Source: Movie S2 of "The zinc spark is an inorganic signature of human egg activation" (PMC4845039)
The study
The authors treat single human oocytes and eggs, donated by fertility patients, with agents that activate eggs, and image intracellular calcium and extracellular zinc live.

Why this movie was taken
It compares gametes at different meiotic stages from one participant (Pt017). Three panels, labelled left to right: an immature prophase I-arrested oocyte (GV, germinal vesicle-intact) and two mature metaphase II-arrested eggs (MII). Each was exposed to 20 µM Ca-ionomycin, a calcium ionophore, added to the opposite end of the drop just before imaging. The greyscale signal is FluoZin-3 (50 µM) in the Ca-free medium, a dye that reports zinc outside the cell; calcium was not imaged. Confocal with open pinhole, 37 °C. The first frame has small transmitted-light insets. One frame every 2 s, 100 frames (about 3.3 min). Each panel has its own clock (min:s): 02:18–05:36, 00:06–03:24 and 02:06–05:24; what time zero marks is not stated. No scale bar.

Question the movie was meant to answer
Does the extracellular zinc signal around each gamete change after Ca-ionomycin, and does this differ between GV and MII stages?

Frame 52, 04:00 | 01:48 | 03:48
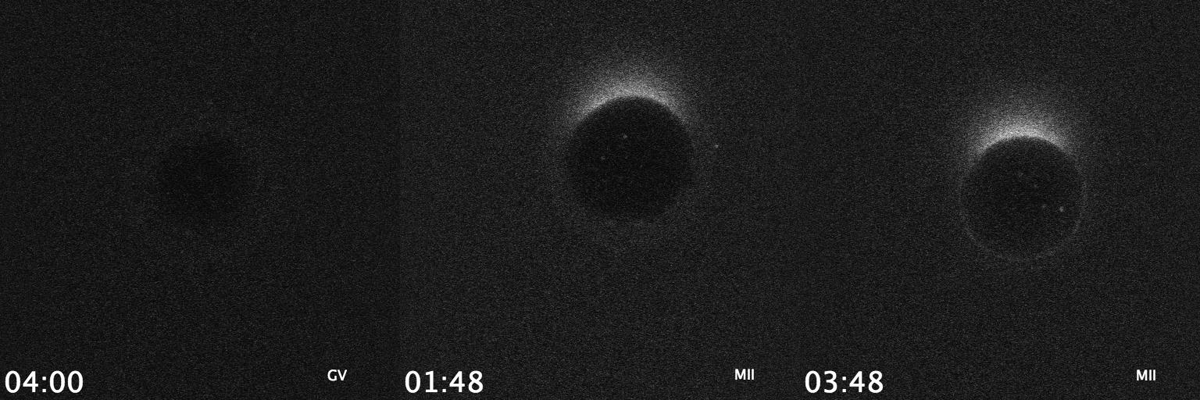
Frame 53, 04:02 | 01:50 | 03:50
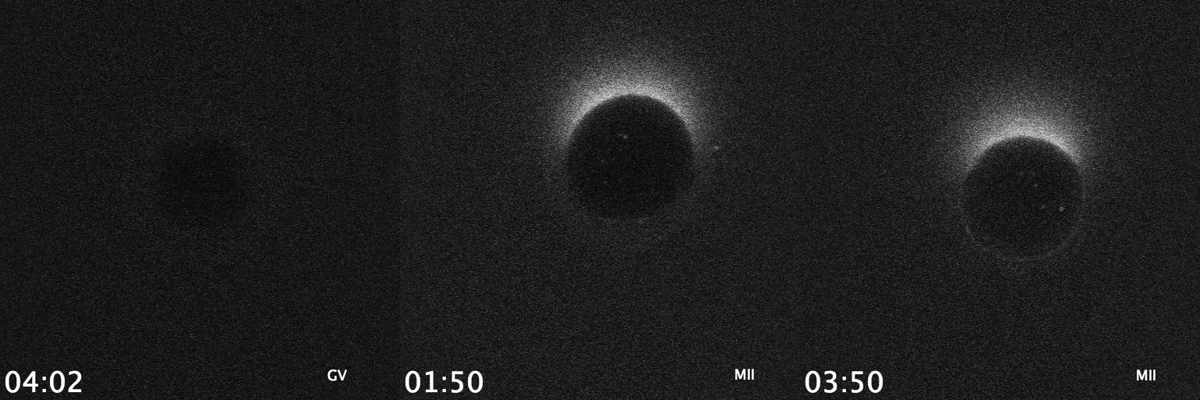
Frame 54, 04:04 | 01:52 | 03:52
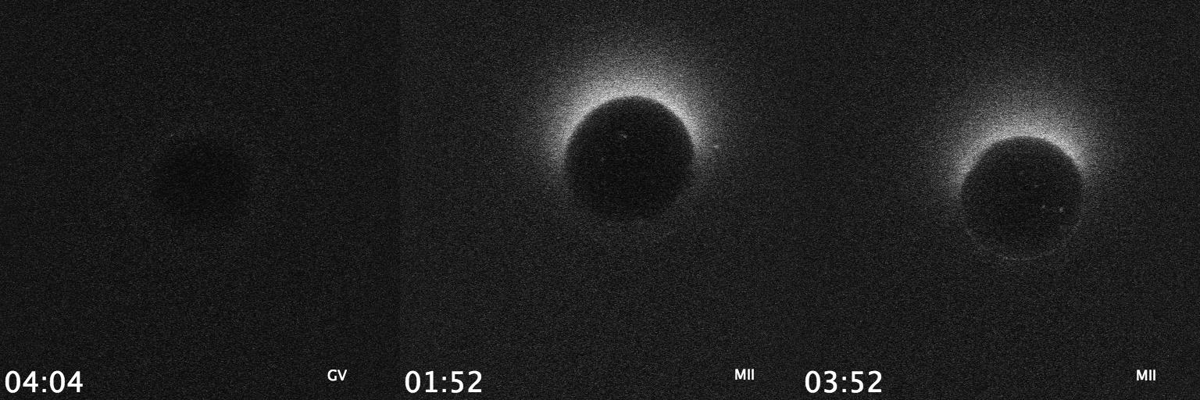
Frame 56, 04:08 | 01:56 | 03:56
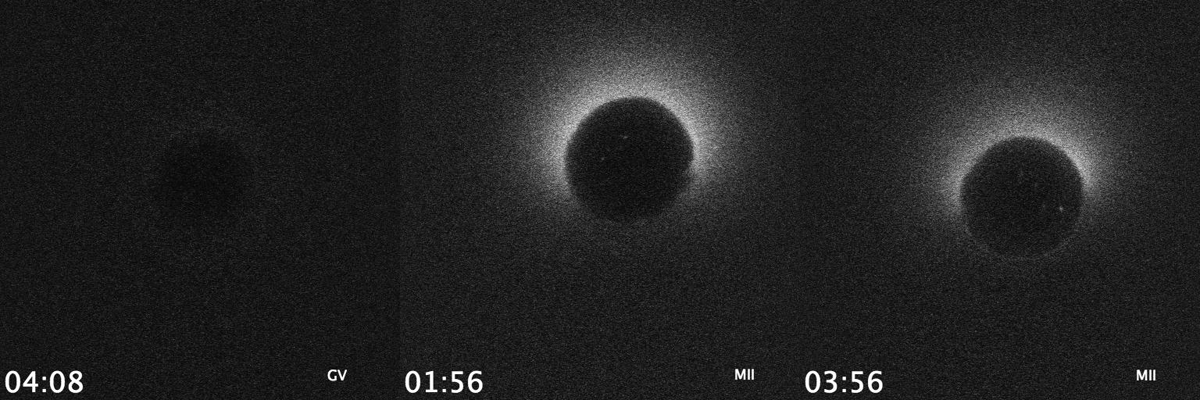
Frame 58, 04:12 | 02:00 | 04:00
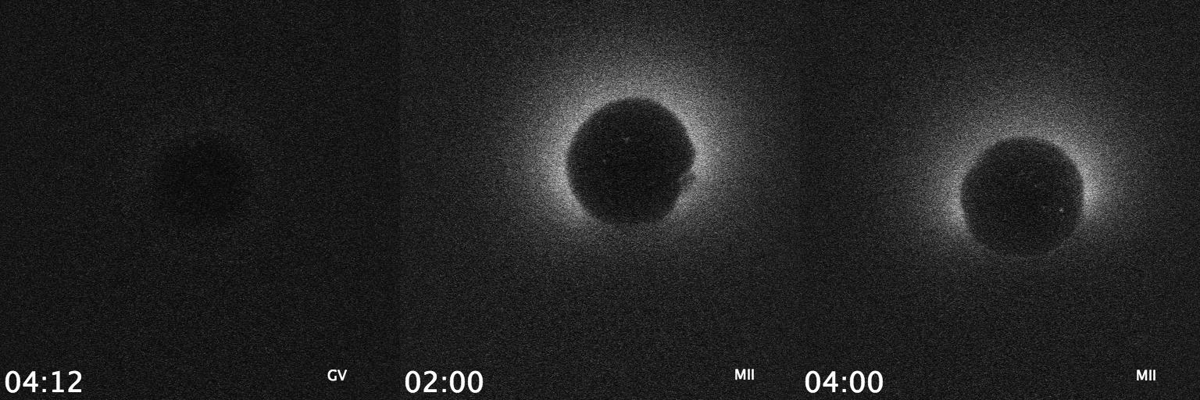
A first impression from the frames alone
The zinc-secreting band seems to run fast, slow, then fast around the cortex, as a flat front crossing a sphere would. In the frames, the brightest surface FluoZin-3 moves by eye from the crest to about 70° in the first 10 s (frames 51-56). It then takes about 8 s to go from roughly 70° to 108° around the equator (56-60), reaches about 128° by frame 62 and 148° by frame 63, and closes at the far pole by about frame 64. These angles are eye estimates, and the peak trails the true onset. Converted to distance along the crest-to-far-pole axis, the progress is nearly even. By geometry, a flat front crossing a sphere at constant speed sweeps the surface slowly at the equator and quickly at both poles, whereas a wave travelling along the cortex at constant speed would keep a constant angular rate. The inference is that the trigger crosses the egg as a roughly flat front, either a calcium wave through the whole cytoplasm or ionophore arriving across the drop. My notes gave one average cortical speed and would have hidden this.

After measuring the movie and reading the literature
Zinc release sweeps one egg as a flat front
In one human egg of the three that could be timed, zinc release sweeps the surface fast, slow, then fast, as a flat front crossing a ball would, and the likeliest but untested cause is the drug arriving from one side of the drop.

When a human egg is activated it throws zinc into its surroundings. In the third gamete of this movie release starts at the top and closes at the bottom. The first reader thought it ran fast, slow, then fast, as a flat front crossing a sphere.

What is seen. For that egg the claim holds. Rise times around its edge fit position along the top-to-bottom axis with 0.96 s error, against 1.43 s for distance along the cortex, and the result is similar in rings further out. Released zinc diffuses and could distort timing, so I modelled that; the axial law still won, in each half of the egg, and simulated cortical waves did not fool the method. A low fixed threshold shows only a small gain. The law is established in 1 of 3 eggs: egg 2 and the egg in Movie S1 are undecided.

The direction is more general. In 4 of 4 gametes in the two movies the sweep starts at the top, including the immature oocyte, whose weak release peaks at top, side and bottom about 18 s apart. The egg in Figure 1F looks similar. In the two eggs where I placed the polar body it points elsewhere.

What is untested is the cause. No tracer was added, and calcium was not imaged in these gametes. Arrival of the drug from the far end of the drop is the likeliest: Methods describe one-ended addition, and in the GV panel background later falls from the top down, as if diluted. Against this, the dilution is readable in 1 of 3 panels and comes after the release, and the egg with the clean law hardly drifts while the other two do. I put delivery at about 0.75.

A flat calcium wave through the cytoplasm is opposed by Movie S1, where the equatorial edges rise about 4.5 s before the midline on a fixed threshold. That is one other egg, and a hollow front also fits a cortical wave, so it does not prove delivery. Starfish oocytes bathed in ionomycin likewise show calcium first in the cortex.

The paper shows the sweep but plots only ring averages; Figure 3 is a different experiment and the supplement adds nothing spatial. Left as new is the axial timing in one egg. Its main use is a caution: in these movies the rise rate of a zinc spark may partly reflect how fast the drug crossed the egg. A tracer, or addition from another side, would decide.

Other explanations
1. Self-propagating cortical wave, perhaps started by the first ionophore to arrive (about 0.15 overall). For: S1 and the left half of egg 2 fit arc as well or better. S1's cortex-ahead calcium fits this too, so S1 does not separate it from delivery. Against: egg 3 arc cost 1162 vs 813.
2. Flat calcium wave through the cytoplasm (about 0.05). For: egg 3 axial timing. Against, 1 of 1 egg with calcium imaged: in S1 at the equator a fixed rise is reached at 21.6 and 21.5 s at the edges but 26.0 s at the midline; the edges lead there under all five thresholds, by about 1-6 s. It is another egg and pseudocolour data.
3. Tilted cortical wave beginning out of focus (about 0.02). Against: free tilt leaves egg 3 arc cost at 1144-1215 against axial 837-847; the central disc does not brighten first. In egg 2 free tilt does improve both fits (arc 1248, axial 1222), so tilt is open there.
4. Diffusion of released zinc mimicking the slowing (about 0.02). Against: forward model and simulations. For: the low-threshold measure is affected.
5. Drift or focus change (about 0.01 for egg 3).
One measurement hard for any calcium-triggered account: in S1 zinc half-rise (about 21 s at the top) comes before rim-calcium half-rise (about 24.5 s). Zinc is brief and calcium plateaus late, so half-rise may not compare onsets; at 30% they are about equal (20.4 vs 20.9 s).

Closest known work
Nearest opened: PMC3377674 (passages). Bath ionomycin in starfish oocytes raises calcium in the cortex first and then the centre, with a cortical flash in 8 of 9. Same: ionomycin acts outside-in. Different: starfish, no zinc, no one-sided front or timing law.
PMC4845039 (source; opened): same eggs and delivery geometry, no timing analysis.
PMC4796984 (passages): mouse zinc sparks, with one IVF case where zinc appeared in the hemisphere opposite sperm entry. Same: spatially uneven release. Different: no front geometry.
PMC6531442 and PMC12698087 came up in searches but were not opened. Eight searches showed no zinc-front geometry by title and opening.
Left as new: the axial timing, in one egg.

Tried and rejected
Chord timing (point-source volume wave) fitted worst (egg 3 half-rise rms 2.7 s). External point-source fits ran to an infinite distance, the flat front. Halo dipole as a flow meter: ambiguous with late release at the bottom. Egg 2 and egg 3 backgrounds as dilution meters: swamped by zinc. The first draft called the pattern an artefact and gave delivery 0.85; both were too strong without a tracer. The first draft also used S1 calcium as support for delivery; it opposes a flat cytoplasmic wave but equally fits a cortical wave. Registration first failed and was rerun.

